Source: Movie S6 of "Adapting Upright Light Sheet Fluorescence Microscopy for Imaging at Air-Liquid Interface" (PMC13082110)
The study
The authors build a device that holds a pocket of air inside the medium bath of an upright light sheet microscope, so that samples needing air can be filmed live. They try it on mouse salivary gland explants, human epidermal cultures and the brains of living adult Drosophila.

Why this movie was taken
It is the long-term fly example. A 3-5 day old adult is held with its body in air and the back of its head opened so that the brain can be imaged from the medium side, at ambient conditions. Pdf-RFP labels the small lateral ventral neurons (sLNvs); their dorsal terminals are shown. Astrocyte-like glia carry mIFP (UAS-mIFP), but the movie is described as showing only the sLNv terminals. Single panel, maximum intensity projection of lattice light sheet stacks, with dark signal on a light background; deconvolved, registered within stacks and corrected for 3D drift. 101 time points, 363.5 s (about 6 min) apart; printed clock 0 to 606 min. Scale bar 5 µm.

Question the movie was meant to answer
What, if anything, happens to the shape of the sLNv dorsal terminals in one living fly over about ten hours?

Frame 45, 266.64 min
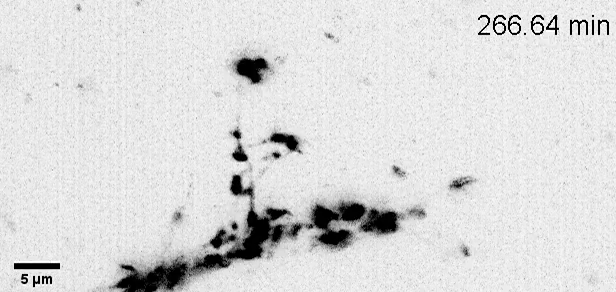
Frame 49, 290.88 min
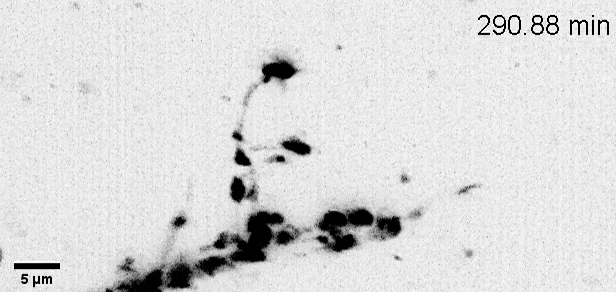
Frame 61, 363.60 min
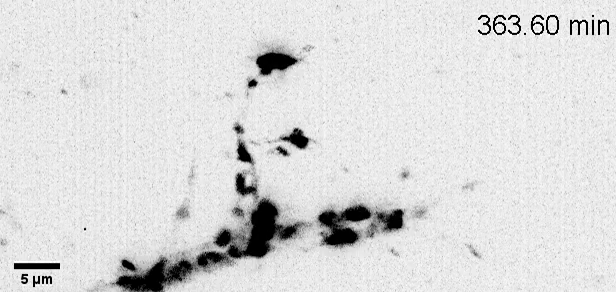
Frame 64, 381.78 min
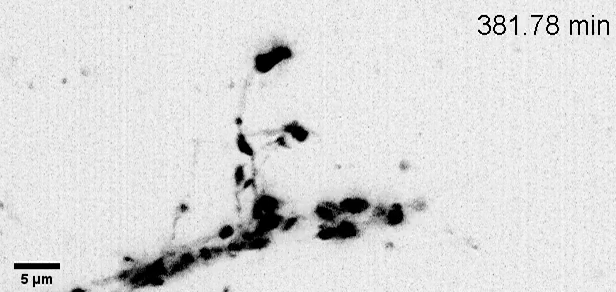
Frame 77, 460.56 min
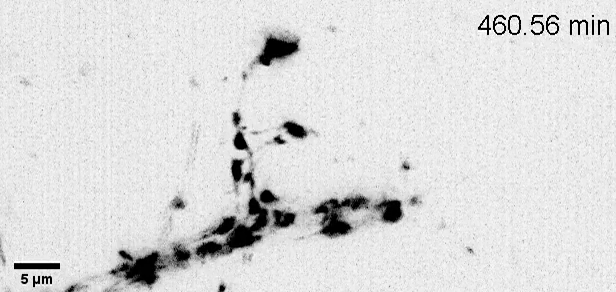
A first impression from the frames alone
A fine sLNv process extends slowly and straight for about 3.6 h, then stops and persists. Seen: no line is detectable beyond the bead early on, when the label is brighter. A line about 4.5 µm long is visible by about 255 min. It reaches about 6.4 µm by 364 min, 8.7 µm by 412 and 10 µm by 473, then holds to 606 min. The stalk below the bead and the new line are nearly collinear, so the bead looks like a varicosity on one continuous neurite. Inference: growth of about 1.5 µm/h, with no branching or retraction, fits slow neurite extension in an adult brain better than filopodial search. It advances while label elsewhere dims, so bleaching cannot explain it. Its straightness suggests it follows a fixed track such as a trachea, a glial edge or another axon. Cytoplasm filling a pre-existing very thin neurite remains the main rival. Single-animal live outgrowth in this arbor would bear on daily remodelling that has been inferred from different fixed brains.

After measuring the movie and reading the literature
Thin fly clock-neuron branch lengthens, then stops
In one living fly, one very thin labelled line appeared beyond a bead of a clock neuron, lengthened to about 10 µm over roughly three hours and then stayed; the paper itself points to it with an arrow, and the label cannot tell true growth from dye filling a branch that was already there.

The test that would settle this, a membrane marker or the raw 3D stacks, could not be run. What follows rests on one process in one fly.

Small ventral lateral neurons are fly clock cells whose dorsal terminals change shape daily, mostly known from different fixed brains. The first reader noticed a fine line lengthening beyond a stalked bead. The line is real. It is detected in 57 of 58 frames from frame 44 on, against 1 of 35 up to frame 35, and that one is also a false positive on the mirror side, which passes in 4 of 101 frames. Averaged early frames match the mirrored control, while an added line of 8 grey was recovered in 12 of 12 and one of 5 grey in 9 of 12; the late line averages 7.6. Total label falls by over a third, so bleaching would hide the line, not create it.

The course is less smooth than described. A short oblique stub appears at frames 36-39. About 5 µm is visible by frame 44, with little gain until about frame 52; a pause fits only modestly better than a steady ramp. The end then advances to about 9.6 µm, at 1.7 µm/h overall (1.4-1.9), and holds from about 7.4 h. Frames 70-76 scatter further out, so a brief overshoot is possible. The bright stretch moves outward and the base dims.

Seen: an advancing RFP-positive end. Untested: growth of the neurite itself, which I put at 55%. The main rival, 30%, is filling. An independent study of these terminals found membrane-labelled protrusions that Pdf-RFP does not fill, and a travelling bolus would also give a moving bright stretch and a fading base. A line rotating or drifting into the imaged volume is about 10%: landmark distances are stable during the advance, but changed early and dipped at frame 41, near the onset. A guiding track is speculation. No link to the daily cycle can be made; no recording time was found in the passages read.

Most important, the finding is the authors' own. Figure 4C puts its red arrow on this line at three times, the text calls it extension of neuronal processes, and the movie caption and published version agree. Supplementary Figure S3 shows only mounting. What is added is a time course, an arrest and the caution about the label.

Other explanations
1. RFP cytoplasm advancing into a thin protrusion already present (30%). For; straight path; moving bright stretch and dimming base; about 5 µm appears quickly. Against: pre-filling signal must lie below roughly 5-8 grey per frame and under about 1 grey in averages. Not excluded.
2. Geometry: a tilted existing line rotating or drifting into the imaged volume (about 10%). For: drift-corrected projection; the bead rises about 23 px; arbor distances changed in the first 20 frames (bead to top 15.8 to 19.6 µm) and dipped at frame 41, close to the onset. Against: distances are stable during the advance, frames 51-81. Needs raw stacks.
3. Noise, splice or display effect, or a non-neuronal object (about 5%). Against: 57/58 frames, mirror 4/101; frame-to-frame differences 7.9-13.9, so no duplicates; bleaching acts the wrong way. Intra-stack motion doubles the line in some frames.
Separate question of cause: growth provoked by head opening, light or temperature rather than by the clock is compatible with growth and untested; Methods give 12:12 light:dark rearing, but no recording time was found in the passages read.

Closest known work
Nearest: the source PMC13082110 and its published version PMC13415789 (both opened in passages): same process, same film, same reading. Left as new: only the measured time course, the arrest, and the caution about the label.
PMC13561074 (opened): sLNv varicosities ex vivo carry thin membrane-labelled filopodia not filled by Pdf-RFP; suggested origin of the morning arbor. Same cells and reporter; ex vivo/fixed comparison, with no elongation followed in the passages read.
PMC2270325 (opened in passages): daily remodelling in fixed brains; favours fasciculation over addition/retraction.
PMC5809495 (opened in passages): sprouts from cut sLNv axons, scored within 4 days; injury model.
PMC5830414 (opened in passages): live adult fly imaging; mushroom body output neuron structure stable 8-10 days.
PMC13202839 (opened in passages): vesicle capture ex vivo; arbor expansion cited.
Ispizua et al. 2025, cited by the source, was not opened.

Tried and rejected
Averaging without bead alignment smears the line (a check against). Fixed-corridor integration had a negative baseline near the bead, -29 in frames 21-30. The per-frame tip finder overshoots in frames 70-76 and is meaningless before about frame 40, so bin medians and robust fits were used. A pause-then-ramp model is only modestly better than a ramp. Background blob counts (about 4-6 per frame) showed no depth change but are a weak test. Bleaching and duplicate frames were rejected.

